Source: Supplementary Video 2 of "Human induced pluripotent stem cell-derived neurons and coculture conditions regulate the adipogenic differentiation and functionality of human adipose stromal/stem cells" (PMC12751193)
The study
The authors build a 3D culture on a microfluidic chip, combining human adipose stromal/stem cells (ASCs) with cortical neurons derived from human induced pluripotent stem cells, to study how nerve cells and fat-forming cells interact. Each cell type is also grown alone as a control.

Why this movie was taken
It is the neuron-only control (no ASCs) for calcium imaging. Neurons from the TUBA1B WTC stem cell line are embedded in a fibrin–collagen 1 hydrogel in the chip's gel channel and kept in a combined neuronal and adipogenic medium (NM-AM). They are loaded with a calcium-indicator dye, Fluo-4 or Fluo-8 (which one is not stated for this movie), shown in green; its fluorescence reports intracellular calcium. Single panel, live widefield imaging at 37 °C. Cultures were imaged on day 7 or 22; the day shown here is not stated. Recordings lasted up to 3 min at the shortest possible interval; the frame interval is not given, and no clock or scale bar is visible in the frames supplied.

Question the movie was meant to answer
Do neurons cultured alone in this gel and medium show calcium activity, and if so, what is it like?

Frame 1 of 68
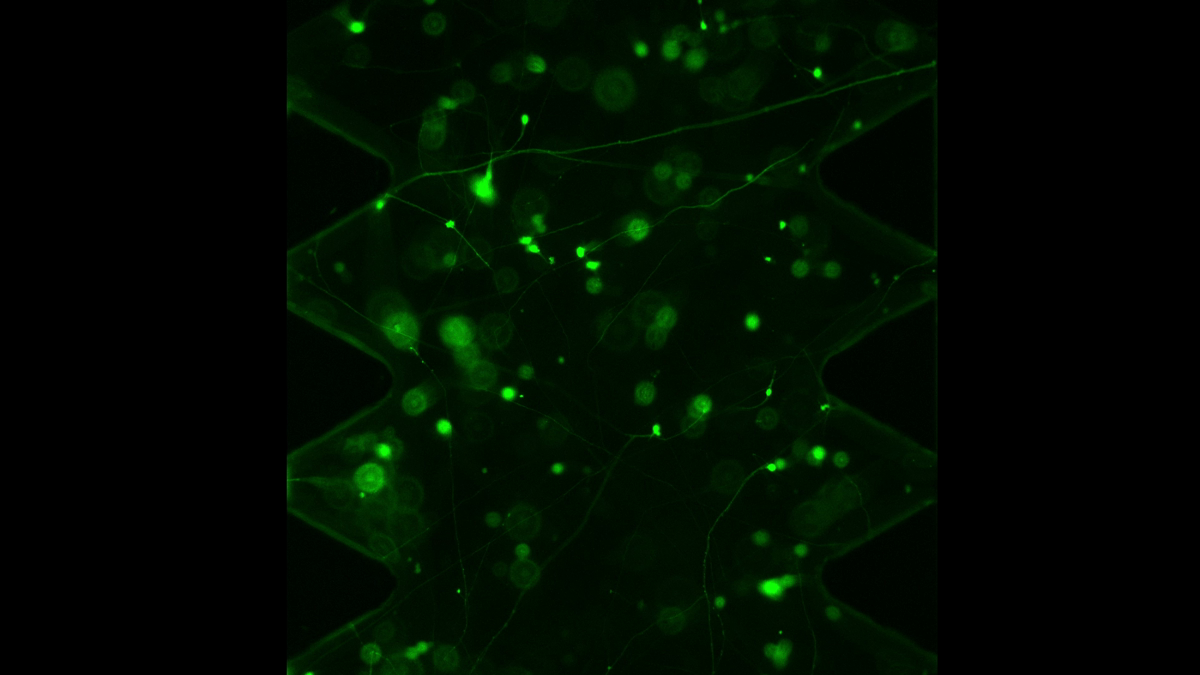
Human iPSC-derived cortical neurons are growing alone in a fibrin–collagen gel, suspended in depth, with small somata extending long, thin neurites between the posts bordering the gel channel. When such a neuron fires, voltage-gated channels, and at synapses glutamate receptors, let calcium in; pumps, exchangers and stores then clear it over a second or more, so the dye should flash quickly and fade slowly. The recording asks whether these neurons do this without ASCs, and whether they do it singly or together.

The neurons have already built processes: one neurite or thin bundle crosses nearly the whole channel, and in the close-up a small soma sends out a long, finely beaded process. Contacts look possible where neurites cross, but the frame cannot show synapses. Many other cells are rounded without visible processes, though the large pale discs are probably somata out of focus.

Brightness varies widely between cells, but a single frame cannot separate active firing from uneven dye loading, cell thickness or the sustained high calcium of stressed cells. Moreover, the TUBA1B WTC line is known elsewhere as a GFP–tubulin reporter; if that version was used, tubulin adds steady signal, especially in neurites. Only changes over time can report activity.

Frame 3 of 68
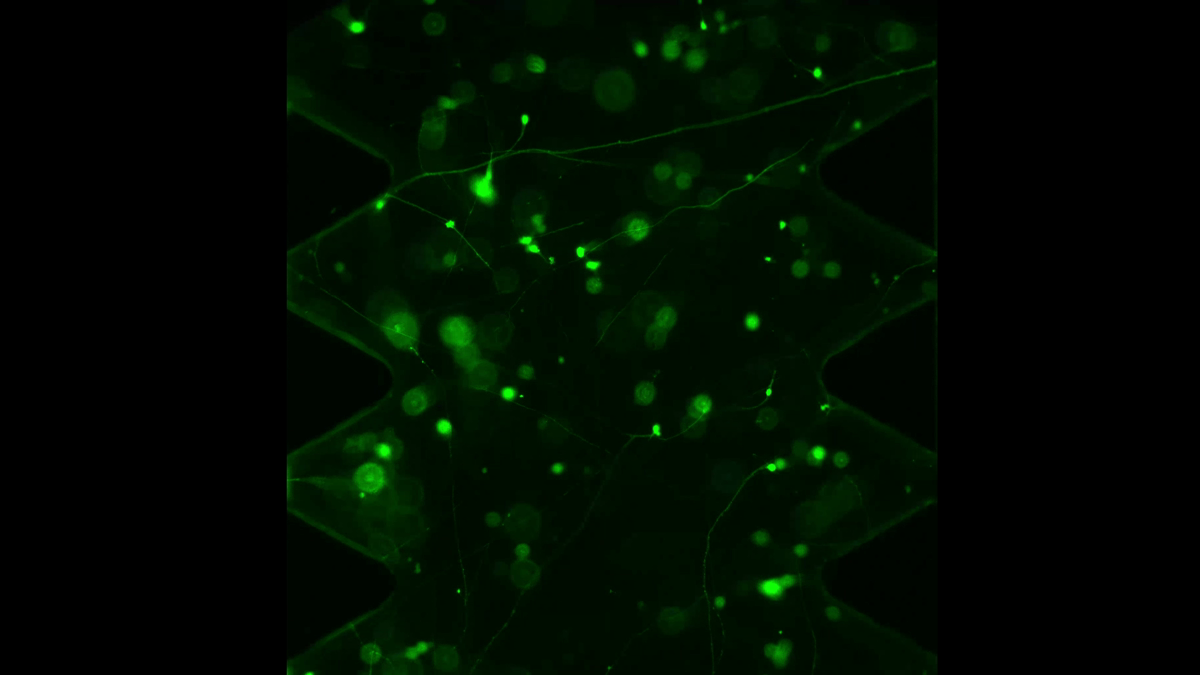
No neuron fires detectably over these three frames. Both the brightest somata and the dimmer rounded cells hold their level to within a few percent, and no flash appears in a cell body or travels along a neurite. One rounded cell behind the long neurite near the centre is a couple of percent dimmer, which could be the slow tail of an earlier calcium rise, but three frames are too few to tell. The steady signal of the others fits heavier dye loading, a compact cell body, sustained high calcium in stressed cells or a constant tubulin–GFP contribution, and these frames cannot separate them.

The finest neurites look fainter and broken, but they have not retracted or lost calcium: they fade together across the field, along with the dim out-of-focus discs, while the thick neurites keep their course and brightness, which points to video compression erasing weak signal.

Three frames are too few to call the culture silent. Immature cortical neurons in other cultures often fire only sporadically, and with the frame interval unknown, the pause between events could easily be longer than this.

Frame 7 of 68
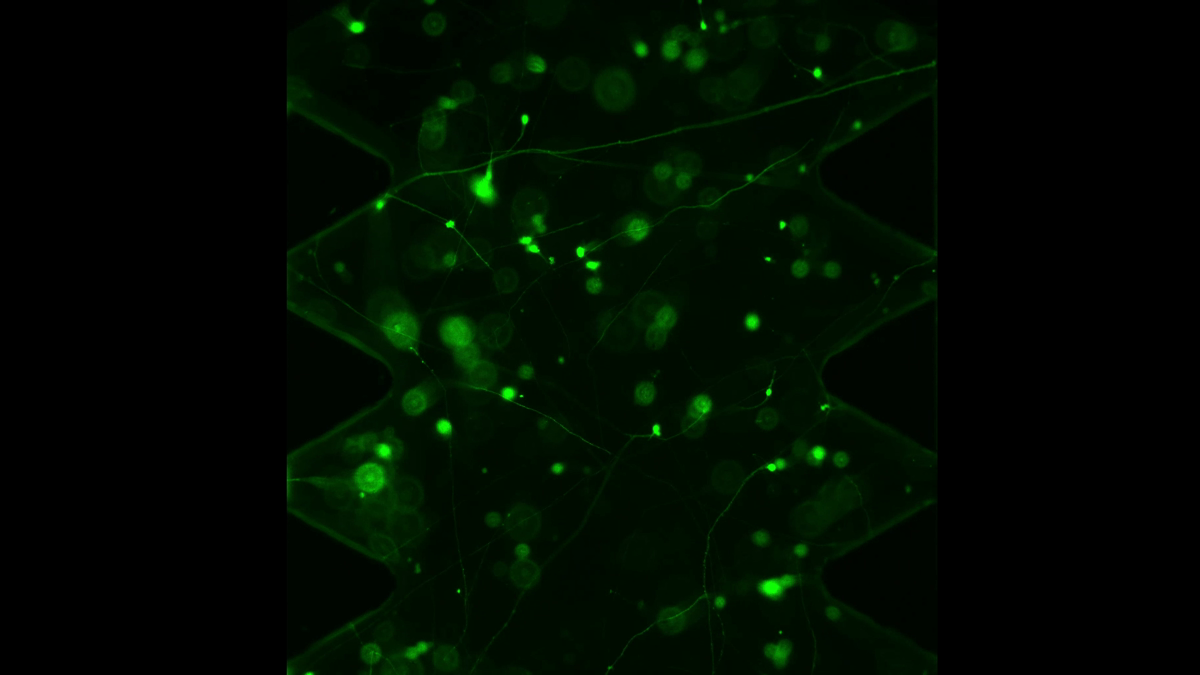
At least two neurites now raise their calcium, the first clear activity in this culture. A process crossing the long beaded neurite in the lower part of the channel brightens first, by about half at its strongest point, and all of its sharply focused stretch rises within the same frame. About a frame later, the process running past a bright soma near the centre follows along most of its visible length, together with a broad out-of-focus band that continues its course toward the upper edge, so this may be one long neurite leaving the focal plane. The beaded neurite that the first process crosses stays flat, as does the thick cross-channel neurite, so recovered video detail cannot explain gains this selective.

Action potentials opening voltage-gated calcium channels along the membrane would explain a rise spread over a whole process within a frame. Thin neurites have much membrane per volume, so calcium climbs readily there. The adjacent central soma adds only a few percent, but its core is already at the top of the display range and could hide more. The close timing could mean a shared input or coincidence, and no connection is visible. A decay back to baseline would strengthen the case for transients.

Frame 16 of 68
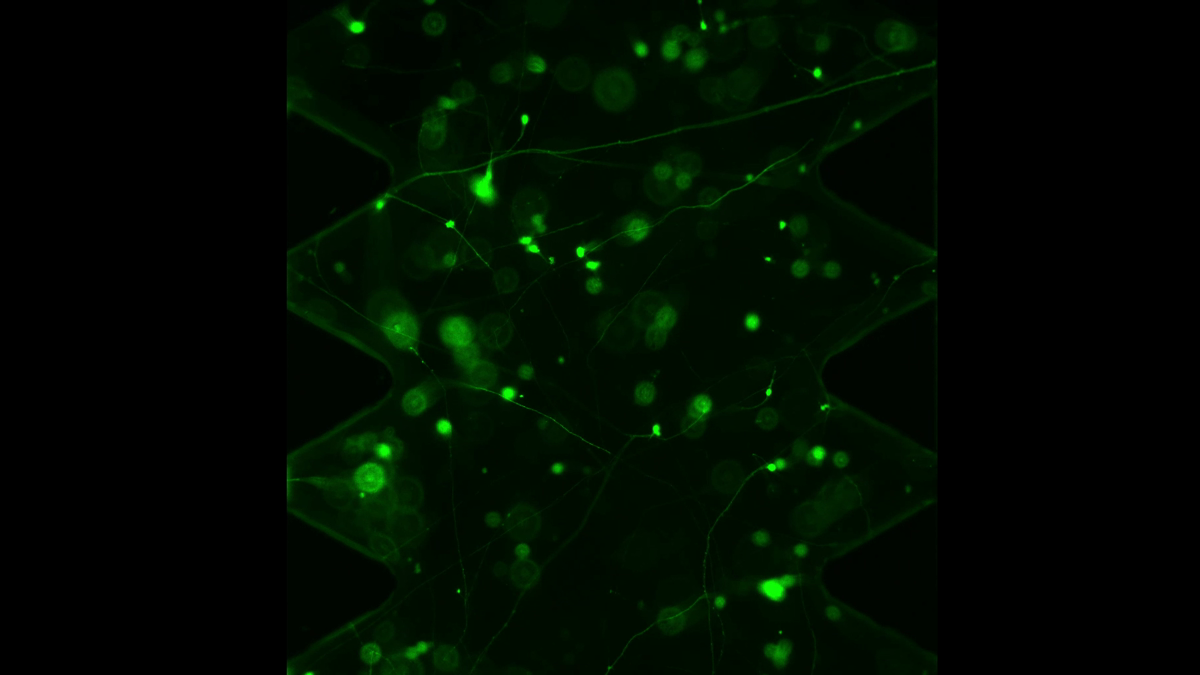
Calcium now begins to clear from the process that fired first: its signal peaks at frames 9 to 10 and has lost about a third of its gain by frame 16, as pumps and exchangers would do after a burst of entry. The central process that followed stays near its peak, so it clears more slowly or keeps firing.

A cell body now joins in. The very bright cell by the lower-right post jumps between frames 8 and 11, adding at least a fifth, and probably more, because its core saturates the display. The first process points toward this cell and rose about three frames earlier, so it may be its neurite, with calcium filling the thicker cell body more slowly, but the stretch between them is out of focus and the link is not proven.

Beside the small soma at the top of the beaded neurite, a short thin process brightens at frames 11 to 13 and then starts to fade, and the rounded cell next to it rises by a few percent in the same frames. A pale, out-of-focus cell in the upper right corner follows at frame 14. Most other somata hold steady. These neurons are therefore active, singly or in small groups, with no shared burst.

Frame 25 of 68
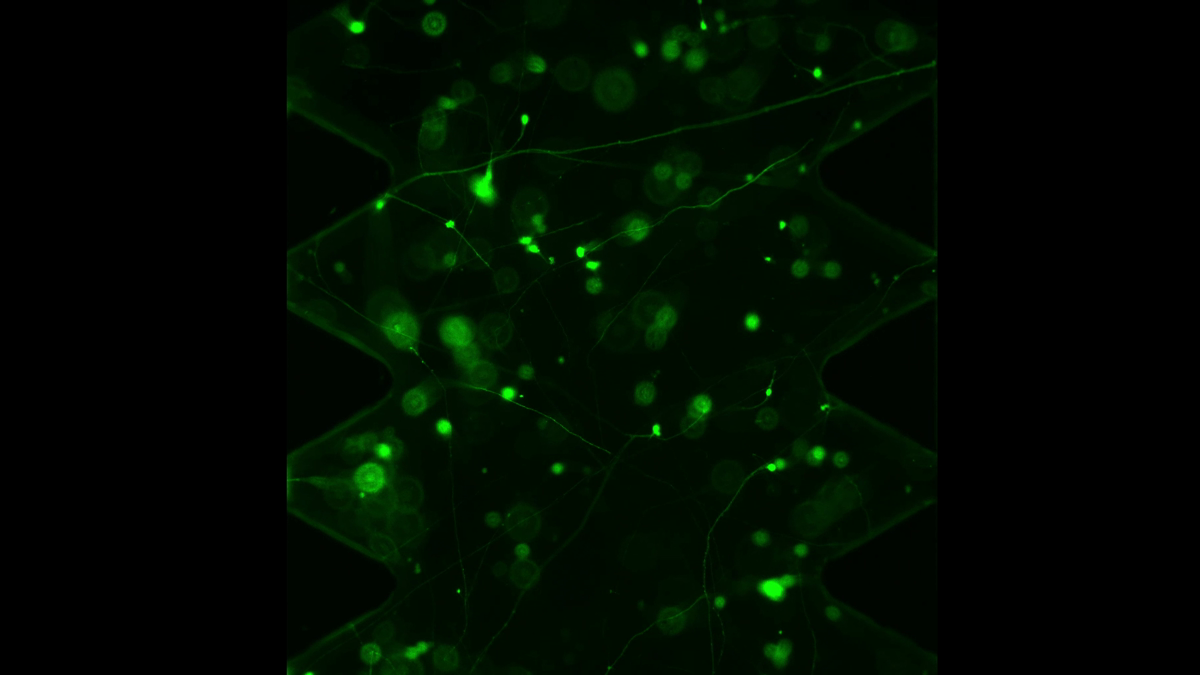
A single rounded cell at the upper edge of the channel now raises its calcium steeply, gaining about 80 percent between frames 17 and 23 and then levelling off, while the somata around it hold their level. Compression or lamp flicker should not single out one cell like this, so calcium probably entered through voltage-gated channels or was released from internal stores. A climb over several frames is slower than the neurite rises and would fit repeated firing or store release. No neurite is visible on this cell, so it could be an immature neuron, a progenitor or a stressed cell.

Other cells change in the opposite sense or more slowly. The brightest rounded cell in the row beside the lower-right soma loses about a sixth of its signal, and the two neurites that fired earlier keep fading, the first of them well over halfway back to its starting level. That is calcium being cleared, and it supports the reading of true transients. A cell at the lower edge, on the side away from the beaded neurite, meanwhile climbs gradually by about a fifth.

The rise at the upper edge stays local, with no neighbouring soma or neurite following, so nothing here indicates transmission or network firing.

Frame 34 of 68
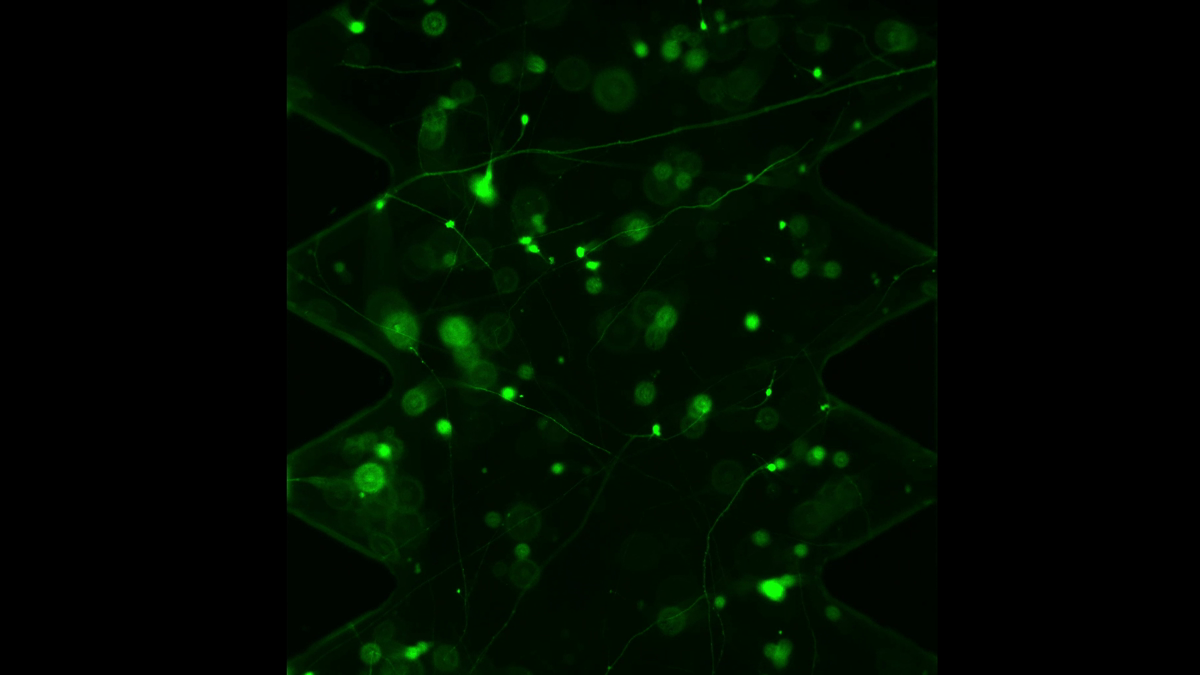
Several neurons now fire within a few frames of one another, each on its own schedule. A thin neurite above the thick cross-channel one lights up along its whole visible length at frames 31 to 32, from the bright swelling at one end, nearly doubling its signal. All of it rises within about half a frame, as expected if a depolarisation opens voltage-gated channels along the membrane faster than the recording can follow. An out-of-focus cell body nearby gains about a sixth in the same frames and could be its soma or a coupled neighbour, though no join is visible.

Cell bodies respond too. A cell at the lower edge that had been climbing slowly jumps by about a third at frames 28 to 30. The very bright cell by the lower-right post rises a second time over the same frames, with a small second rise in the process that points toward it, which strengthens the pairing of those two. A mid-channel cell in a small cluster gains about a quarter at frames 33 to 34. The short process beside the small lower-right soma also repeats its earlier rise at frame 26.

The upper rounded cell has passed its peak and slips down by about five percent, so its calcium is clearing slowly. Many other somata hold their level, and there is no burst across the culture.

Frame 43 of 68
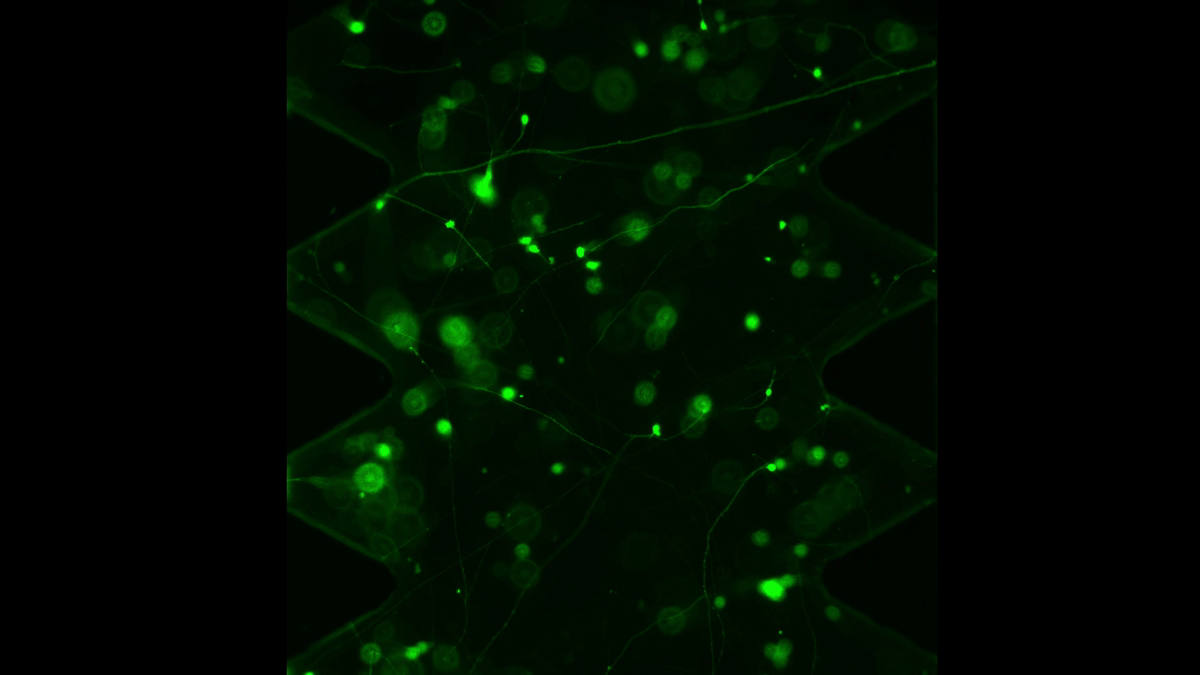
The neurons are now mostly clearing calcium, and almost nothing new starts until the last frame or so. The thin upper neurite that fired last fades along its length, losing about a quarter of its gain, and the swelling at its end loses about half. The lower-edge cell, the mid-channel cell and the very bright cell by the lower-right post slide down over the same frames, as do the neurites that fired first.

These parallel declines are calcium leaving the cytoplasm through pumps, exchangers and uptake into stores in cells that fired at different moments. They are not the video softening, since the thick cross-channel neurite and the steady out-of-focus cells keep their level. The swelling falls to about a third of its gain in roughly twelve frames, faster than the upper rounded cell, so clearance differs widely between cells.

The bright neuron whose process meets the thick cross-channel neurite shows no flash, but its core is at the top of the display range and could hide one. Cells that stayed steady probably report resting calcium plus dye loading. Fluo dyes respond weakly near resting calcium, and widefield haze dilutes small changes, so rare or single spikes could go undetected. Large shared bursts spanning several frames should have shown, and none did.

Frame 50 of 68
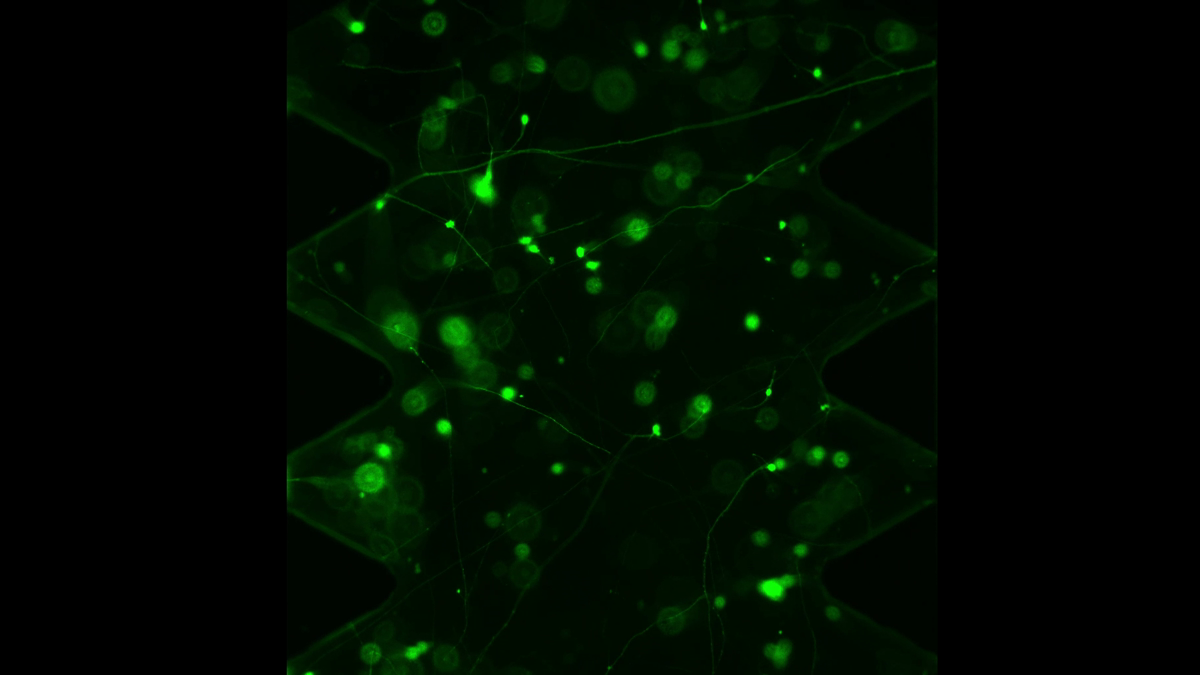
The culture now produces its closest approach to shared activity. Within about three frames, from 44 to 46, two rounded cells raise their calcium strongly: one behind the long neurite near the centre, by about 40 percent, and the last in the row beside the lower-right soma, by about 65 percent. In the same frames a smaller cell near the lower-right post gains about a tenth, a fine process crossing the neck of the bright neuron near the thick neurite lights up, the short process by the lower-right soma repeats, and the central neurite that fired early rises a little again.

These cells lie far apart and are not joined by any visible process, while many neighbours and the thick cross-channel neurite do not change, so this is no video refresh. Loose synchrony could come from a common synaptic drive or a diffusible signal, but with this many independent cells some overlap is expected by chance.

From frame 47 the thin process arching from beside the bright neuron toward a rounded cluster also brightens, as beads along a course that was already there, so this is a calcium gain and not growth. The mid-channel cell fires again at frames 49 to 50. The bright neuron itself shows only a small gain at its unsaturated margin, and most somata stay quiet, so this is not a network-wide burst.

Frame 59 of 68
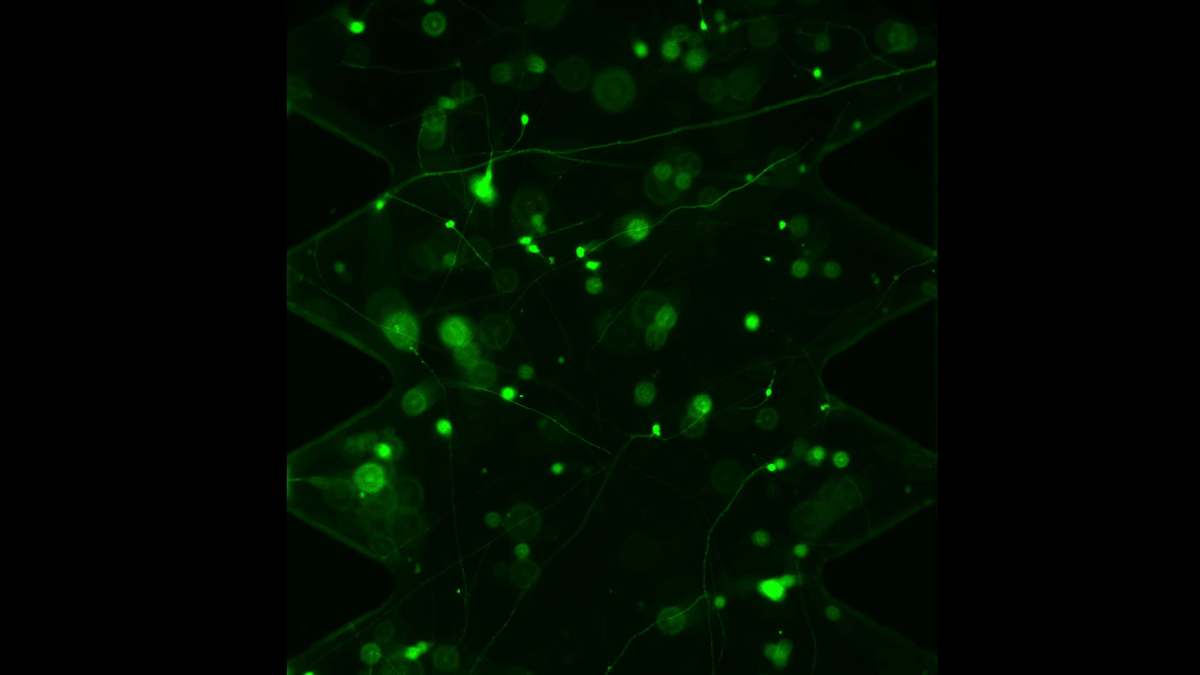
Several cells fire again, so repeated activity is a property of this culture. At frame 51 the process crossing beneath the beaded neurite rises for a third time, nearly to its first peak, and within a frame the lower-edge cell jumps by about a fifth and then starts to decay. The very bright cell by the lower-right post rises at frames 56 to 58. The process pointing toward that cell fired five or six frames before it, a longer lead than earlier, so either calcium fills the cell body slowly or the two are separate cells that tend to be active together.

Other changes are smaller. A large bright, out-of-focus cell on the side away from the lower-right post gains under a tenth over frames 53 to 57, and the long neurite near the centre brightens at frame 56. The mid-channel cell loses part of its second rise.

The two rounded cells that stepped up together, one behind that long neurite and the other at the end of the row, stay high with little change. Such a plateau suggests continued firing or slow clearance, with lasting calcium overload still possible. The beaded neurite is steady along its length, and the thin arch beside the bright neuron fades slightly without extending. There is no shared burst, and each event stays local.

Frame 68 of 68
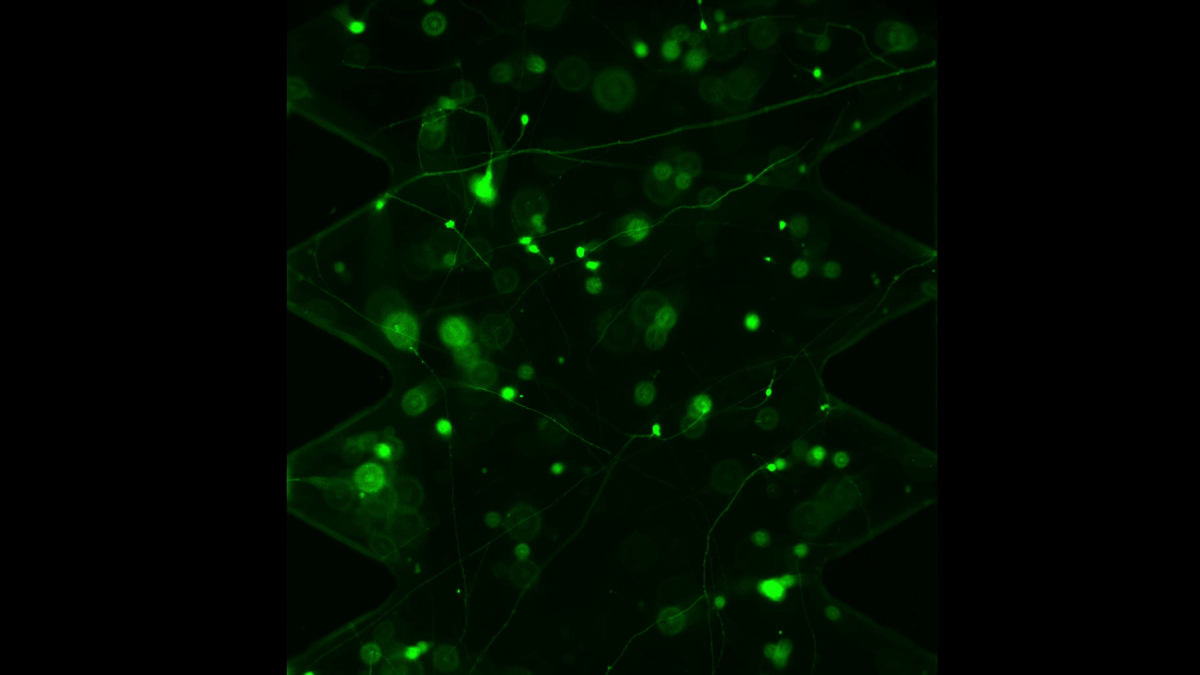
The neurons end the recording with some cells clearing calcium and others just firing. The two rounded cells that had stayed high now fall: the one behind the long neurite near the centre loses over half of its gain, and the last in the row about half. Recovery in both argues against irreversible calcium overload. The neighbouring bright cell in the row, long in decline, rises again by about a fifth over the last four frames, and the lower-edge cell fires once more at frames 66 to 68.

The strongest neurite event comes in the final frame. A broad, partly out-of-focus process beside the bright neuron doubles its signal along its whole visible course at once, curving over the rounded cluster and forking into two fine ends. It takes a different path from the thin arch seen there earlier, so it is another process. Gain along the whole length within one frame fits a spike opening voltage-gated channels throughout. Whether this neuron owns it is unclear, since the process may pass behind and the soma is too bright to report a change.

A frame earlier, a fine neurite near the upper edge brightened at several beads together, and one at the right edge has been climbing slowly. The recording ends before these can decay. Most somata stay steady, and activity remains local and largely asynchronous.

